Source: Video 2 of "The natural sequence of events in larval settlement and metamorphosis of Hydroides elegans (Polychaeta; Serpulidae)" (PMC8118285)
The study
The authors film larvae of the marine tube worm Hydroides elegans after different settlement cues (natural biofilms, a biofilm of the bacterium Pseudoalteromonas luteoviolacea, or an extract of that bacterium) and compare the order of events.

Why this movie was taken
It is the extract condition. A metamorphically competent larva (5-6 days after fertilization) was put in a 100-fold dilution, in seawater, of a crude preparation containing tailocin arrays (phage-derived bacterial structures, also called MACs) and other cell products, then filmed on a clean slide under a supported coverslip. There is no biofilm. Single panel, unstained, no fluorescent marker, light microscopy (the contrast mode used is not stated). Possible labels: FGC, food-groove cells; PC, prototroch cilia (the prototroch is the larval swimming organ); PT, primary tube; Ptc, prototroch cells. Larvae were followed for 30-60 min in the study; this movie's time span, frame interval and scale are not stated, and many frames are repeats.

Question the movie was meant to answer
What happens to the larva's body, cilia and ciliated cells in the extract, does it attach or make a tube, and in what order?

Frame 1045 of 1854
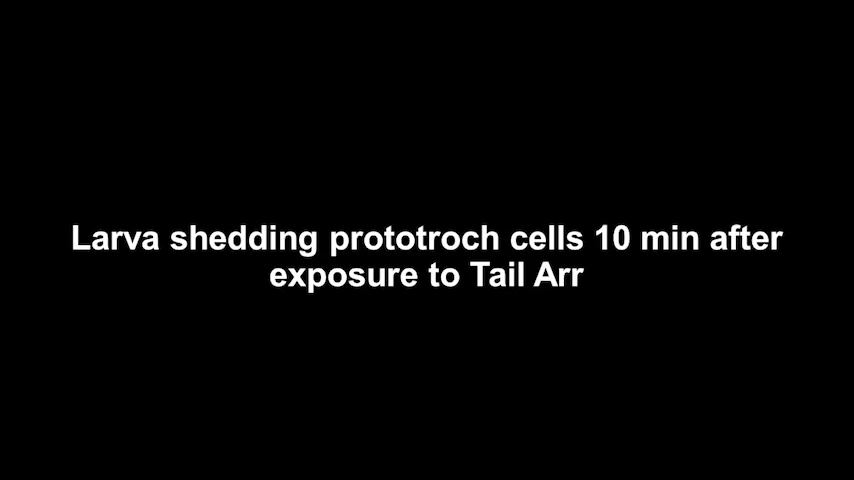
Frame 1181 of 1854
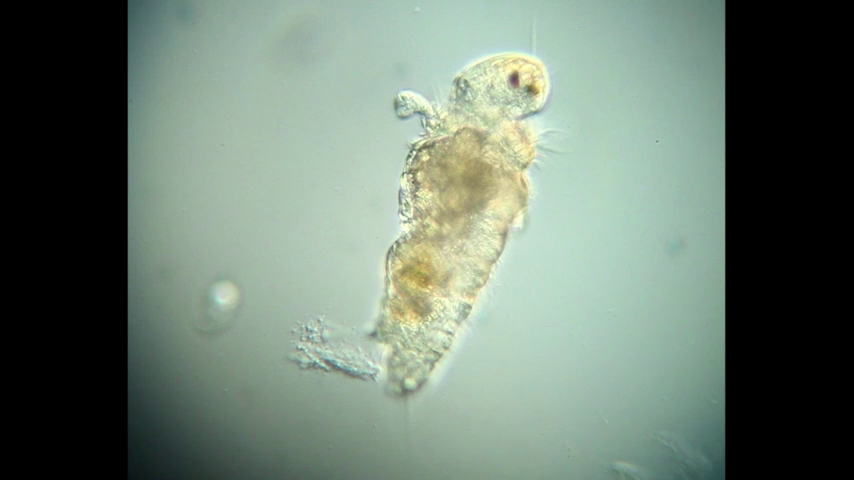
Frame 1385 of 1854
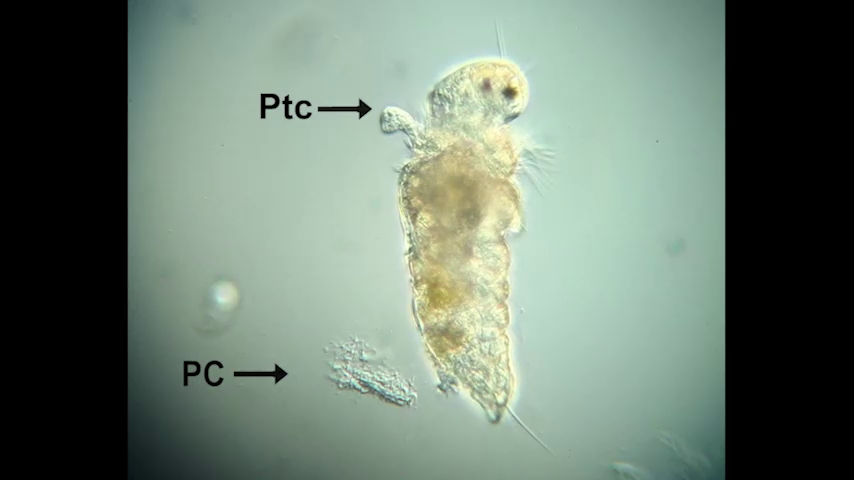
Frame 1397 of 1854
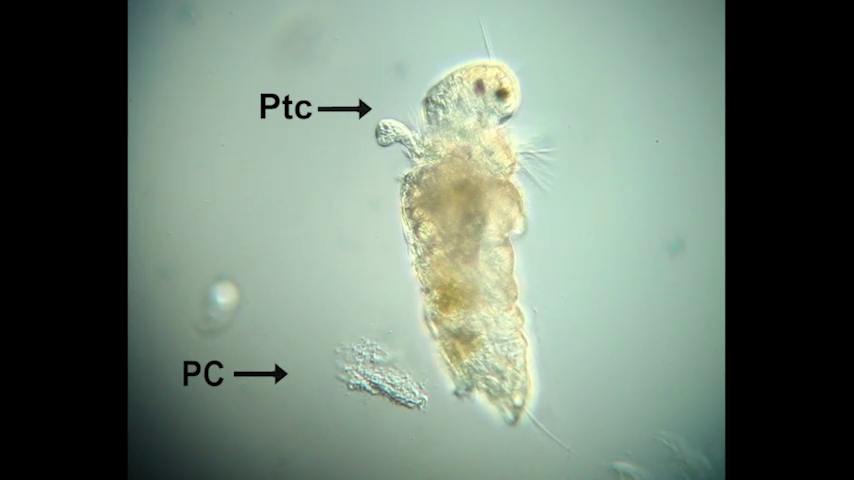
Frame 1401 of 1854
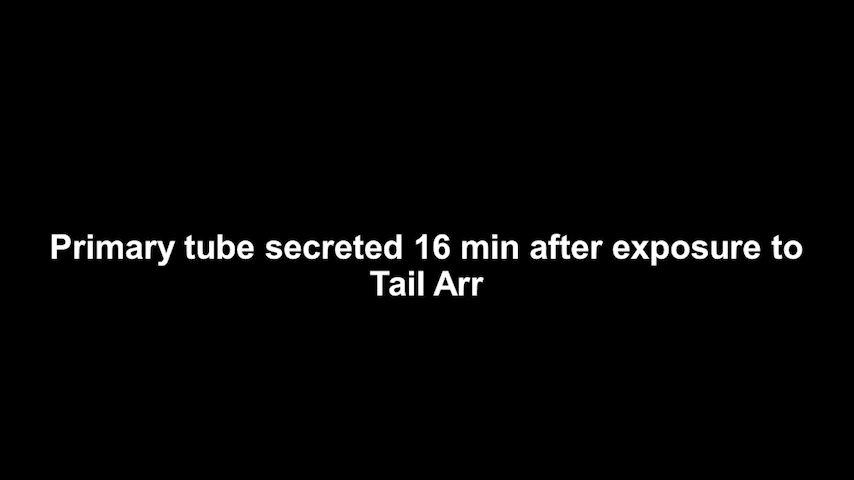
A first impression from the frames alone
Prototroch cells peel off as one curled, cohesive piece, so their mutual adhesion may outlast their hold on the body. Seen: the Ptc mass keeps a hooked, club-like form on a narrow stalk through the whole scene. It tilts with the head but does not break into single cells. Inference: the separation plane lies between the prototroch and the underlying or neighbouring epidermis, while junctions among the prototroch cells hold. The curl would fit apical–basal tension released once the strip is freed. This refines the earlier idea of adhesion failing cell by cell, and argues against simple lysis of each cell, which should give swollen or fragmented bodies. Mucus binding loose cells together is the main alternative.

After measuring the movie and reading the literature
Shed swimming-organ cells hang as a stalked clump
In one tubeworm larva exposed to a bacterial extract, a compact, hooked piece labelled as swimming-organ cells hangs from the body by a stalk and keeps its shape through one short clip, but the film cannot tell whether it is one big cell or several stuck together, or how it came loose.

The mechanism proposed by the first reader is untested here: no cell count, junction stain, viability dye or filmed detachment exists. What remains is one hanging mass, in one larva, in one clip.

That mass is real. It has a smooth outline, a lumpy interior and a tapering stalk at the head-trunk junction. Its shape matches a template in 55 of 55 kept frames (median 0.94, minimum 0.86, rotation within 10 degrees); a body region reaches at most 0.80 and another hanging clump in the same movie at most 0.78. It does not fragment. The authors print it as Fig 4C.

The explanation does not follow. The clip is 217 file frames, about 7 s at an assumed 30 frames/s, and the hook is complete in the first frame. Staying whole for seconds hardly tests junctions, and a curl that was never seen forming cannot show released tension. 'One piece' may mean one cell: no boundary is resolved in the club, although rounded lobes are resolved in the food-groove clump. Tightly packed cells would also hide their boundaries, so this is only a lean. In Fig 3A the prototroch cells in place form a curved group of similar size, so size and curve may be native.

Comparisons do not support a general rule. None of three other movies shows such a mass. Pre-competent larvae in extract lose separate rounded cells (Fig 5B), and Phestilla loses small separate bodies. On biofilm none appears in 32 sampled frames, where the table says prototroch cells are never lost. Copious mucus is reported in extract and could bind cells.

Two free bodies at 16 min are near the club in size, but the left is 10-25% larger, their shape matches drop to 0.57 and 0.77, and a similar body in the earlier scene lies elsewhere. I therefore withdraw any claim that these are shed prototroch pieces.

Fig 2 draws prototroch-cell loss before food-groove loss in 19 of 19 extract columns, the reverse of this movie's title cards, so the order here should not be generalised.

Nearest work is the source paper itself; PMC11796346 adds membrane pores on larval cilia, a damage route that the intact outline does not exclude. My estimate is one or a few large cells 50%, a junction-linked strip 30%, mucus-bound cells 20%. The form is confirmed and already pictured; its cause cannot be told from this film.

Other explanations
(1) First reader's idea: a multicellular strip whose cell-cell junctions outlast its hold on the body (about 30%). For: cohesive, lumpy. Against: no cell boundary, strip or separation plane visible; keeping shape for seconds is a weak test of adhesion. (2) Loose or dying cells bound by mucus (about 20%). For: the paper reports copious mucus, and food-groove cells hang as a clump in the same movie. Against: the outline is smooth, not beaded. (3) Curl from released apical-basal tension: untestable; the hook exists from frame 1, the in-place prototroch is already curved, and bending, drag or folding would look the same. (4) Simple lysis: the intact outline argues against immediate disintegration; granularity and a rounded bulb do not exclude swelling or membrane damage. (5) Imaging artefact: excluded; the mass moves with the larva through focus changes and is printed in Fig 4C.

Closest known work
Nearest: PMC8118285 (opened), same event and same picture; what it leaves unsaid is cohesion and mechanism, which the movie does not establish. PMC11796346 (opened, passages): the arrays bind prototroch and metatroch cilia and form pores there, and let an impermeant dye into human cells; a possible damage route, with nothing on how cells detach in the passages read. PMC6748791 and PMC12338128 (opened, passages): nothing on detachment in the passages returned. Searches gave no title or opening on cohesive prototroch shedding; this is a limited open-access search. Left as new: only the measurement that the shape is stable for one clip.

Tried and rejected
Corrected: I earlier wrote that a defocused body in the prototroch scene lay about where the left free body lies at 16 min. It does not: (222,298) versus (289,196) px, and it stays within about 1 px through the earlier scene. Identity is unknown, so the claim of shedding in repeatable units that survive release is withdrawn. Against persistence of shape: over the sampled 16-min scene the right body's match fell to 0.57 (median 0.72, 30 frames) and the left's to 0.77 (median 0.90, 39 frames), with focus changes and the head nearby. Sizes also differ: the left body is 10-25% larger in area than the club. The first outline measure was clipped by its window and is not used. The right-body area at 1845 (2178 px2) is discarded because it merges with the head. Looked for a filmed lift-off: frames 1037-1041 show only blurred bulges before the title card. Looked for cell boundaries: none.

